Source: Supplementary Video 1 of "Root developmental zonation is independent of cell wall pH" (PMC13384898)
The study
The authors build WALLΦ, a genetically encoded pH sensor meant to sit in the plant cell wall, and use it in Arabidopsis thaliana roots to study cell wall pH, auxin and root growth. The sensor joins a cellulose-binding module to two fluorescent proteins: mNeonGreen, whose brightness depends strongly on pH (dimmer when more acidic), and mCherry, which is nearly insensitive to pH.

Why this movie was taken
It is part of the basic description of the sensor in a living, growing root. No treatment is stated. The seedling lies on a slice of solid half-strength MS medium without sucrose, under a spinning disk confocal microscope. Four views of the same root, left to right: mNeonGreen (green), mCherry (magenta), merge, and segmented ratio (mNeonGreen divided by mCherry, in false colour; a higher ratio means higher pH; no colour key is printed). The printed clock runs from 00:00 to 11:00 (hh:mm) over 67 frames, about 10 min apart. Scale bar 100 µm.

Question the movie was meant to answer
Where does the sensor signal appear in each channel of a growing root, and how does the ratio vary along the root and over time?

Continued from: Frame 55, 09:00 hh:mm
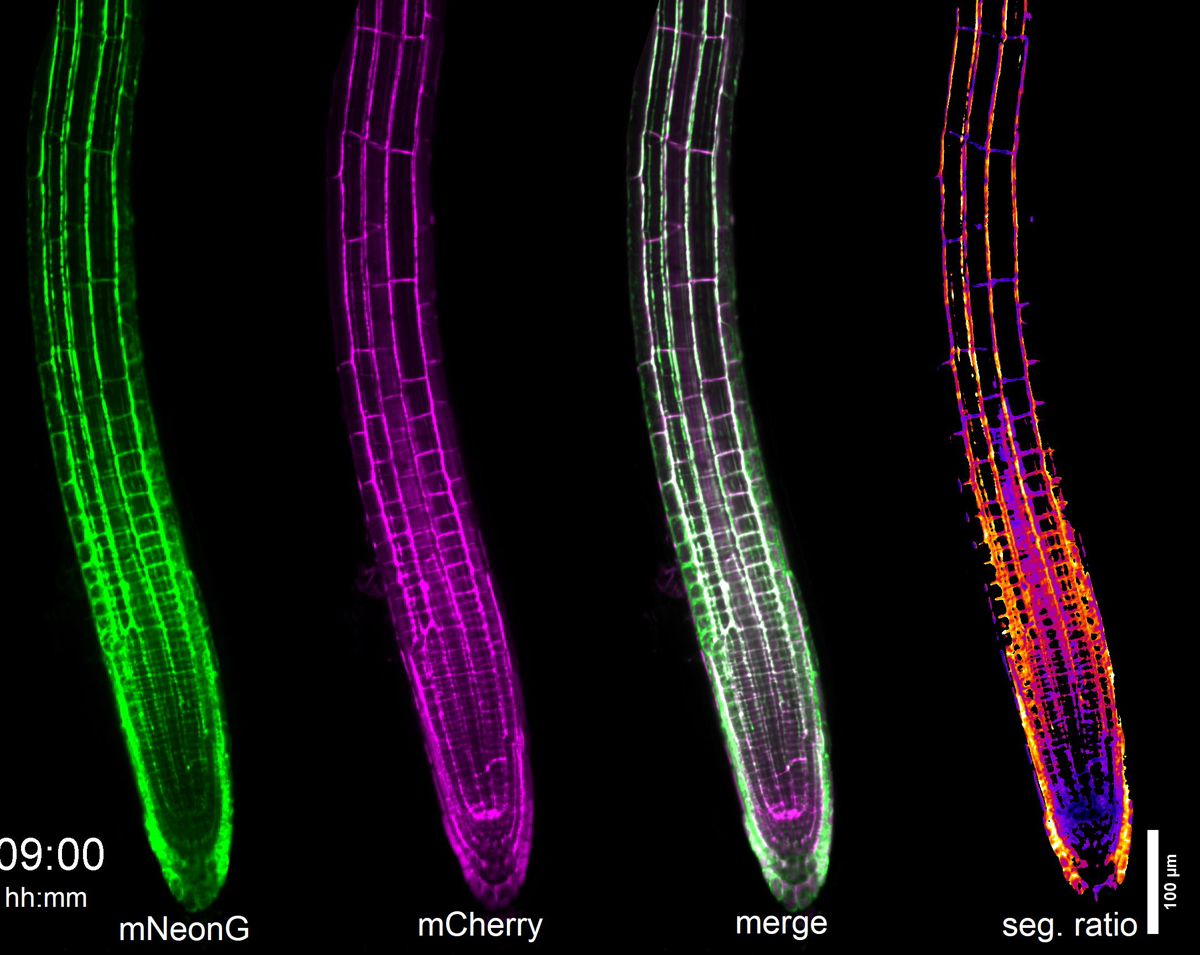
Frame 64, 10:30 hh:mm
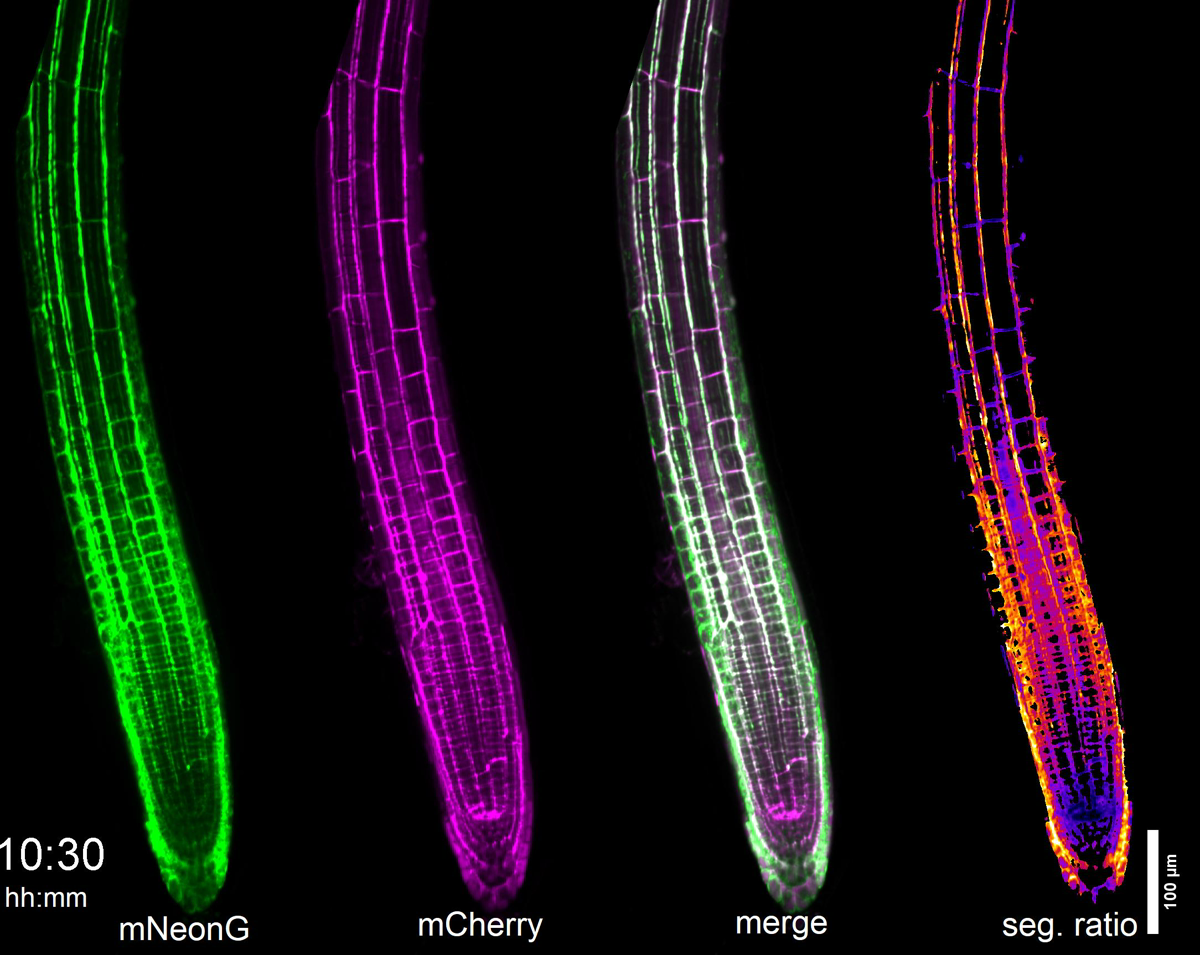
Probable root-hair initiation spreads rootward along one epidermal file. A second mCherry-rich spot becomes clear around 09:20 and a third around 10:00, each in the next younger cell and again near that cell's rootward end. One spot per cell, always at the same pole and appearing in order of age, fits trichoblasts and argues against cap remnants. Each new spot arises closer to the tip, at roughly 500 and then 470 µm from the stem-cell region, so maturation is advancing as the elongation zone shortens. In the oldest spot mCherry rises while mNeonGreen falls, as expected if its wall is acidifying, although sensor turnover could do the same.

Elongation is no longer falling. Older cross walls again move about 60 µm shootward without a pause, so the root has slowed rather than stopped. The oldest tracked cells gain under 5%, while the youngest followed gain about 20 to 25%, slightly more than before just beyond the meristem. Older walls hold against turgor, probably because they have stiffened. Cross walls stay low, inner side walls stay higher, and the outermost segmented walls of the older cells read lower than at 09:00. The low axial patch keeps its shootward limit while neighbouring cells move past, so it belongs to a tissue zone or optical depth rather than to one set of cells.

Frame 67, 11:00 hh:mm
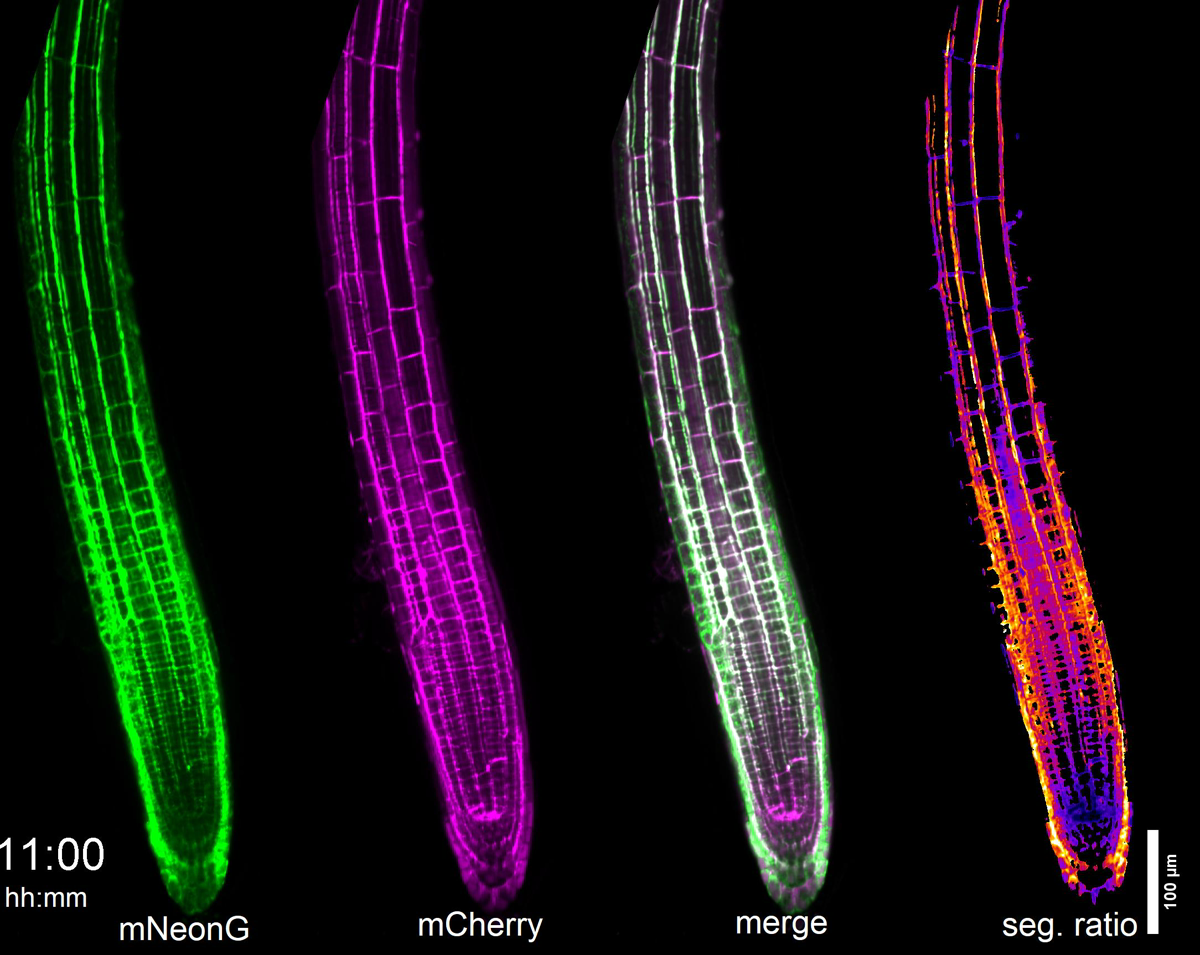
The root is still growing steadily as the recording ends. Older cross walls move about 20 µm shootward in 30 minutes, in near-equal steps. That is a little over 40 µm per hour, matching or slightly exceeding the previous interval but only about two fifths of the starting rate. A long older cell in one outer file shows no measurable lengthening, so its wall is simply carried along. The movement comes from shorter cells below it, where walls still yield to turgor. Both sensor signals have brightened through the movie, so heavy bleaching is not apparent, though milder light stress cannot be excluded.

The ratio pattern does not visibly change: cap flanks and inner side walls stay high, while cross walls and the axial patch stay low. Across the movie, the ratio follows tissue position and wall type more clearly than growth rate, though fluorophore turnover and optical depth prevent a simple pH reading. The three mCherry-rich spots ride shootward with their epidermal cells, keep their low ratio and do not clearly lengthen. They are probably hair bulges still in initiation, before tip growth begins.

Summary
Root growth begins in the meristem, whose cells are displaced into the elongation zone. There, turgor stretches walls that yield, until the walls stiffen and the cells stop lengthening. In the acid-growth model, proton pumping, tuned by auxin, promotes this yielding. WALLΦ reports the balance as pH-sensitive mNeonGreen over near-insensitive mCherry.

Growth slowed from the start. Older tissue left a nearly fixed tip at about 100 µm per hour in the first hour, near 80 by 01:30–03:00, about 60 by 06:00 and about 40 from 09:00, then held steady to 11:00. Cells just beyond the meristem kept stretching at similar rates, while the shootward part of the growth zone stopped. From about 08:00, three successive epidermal cells formed mCherry-rich spots near their rootward ends, probably the first root-hair bulges. The root bowed gradually, perhaps because the medium resisted it.

The ratio rose in the meristem and early elongation by 01:30. Meristem walls rose further until about 07:30, whereas side walls in elongation fell gradually by up to about a quarter. Cross walls fell much more as they aged. Cap flanks stayed high and the innermost tip low.

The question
The movie answers this partly. It clearly shows where the signal lies: both fluorophores outline cells throughout. mNeonGreen is strongest along the cap flanks, while mCherry also has diffuse signal in the tip and central axis (00:00, 06:00, 11:00). The relative ratio pattern is also clear: high cap flanks, low inner tip, and higher side walls than cross walls in elongation (00:00–11:00). Change over time is real in the ratio but less secure as pH. Both signals roughly doubled, so more tissue passes segmentation later, and optical plane or sensor turnover may contribute. Without calibration or a colour key, no pH values follow, and the outermost epidermal wall is poorly sampled.

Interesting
1. Cross walls lose more than half their ratio as cells age, while side walls lose far less. Cross walls might be locally acidic, or simply hold older sensor in which mCherry outlasts mNeonGreen. The pattern is fairly certain, its cause is not. Test: calibrate the ratio in buffers, and compare a sensor whose green fluorophore is pH-insensitive.

2. The elongation zone shortens from its shootward edge, and hair initiation follows it toward the tip (about 530 to 470 µm from the stem-cell region). Walls that stop growing do not read more alkaline. A root carrying another apoplastic sensor, filmed in the companion movie, slows similarly, so shared imaging or mounting conditions may be responsible. The shortening is well supported, its cause is a guess. Test: low-light and mechanically unconfined controls.

3. In the clearest presumed hair bulge mCherry rises while mNeonGreen falls, matching the local wall acidification reported at hair initiation (PMC9363702). Identity is likely, the pH reading is not yet proven. Test: film to tip growth, and clamp the pH with buffer.

4. A short mCherry-rich band persists just inside the columella, near where the stem-cell niche should lie. Slowly dividing cells there may retain old sensor. The band is clear, its identity and cause are guesses. Test: add a quiescent-centre marker such as WOX5, and follow the sensor after pulsed expression.

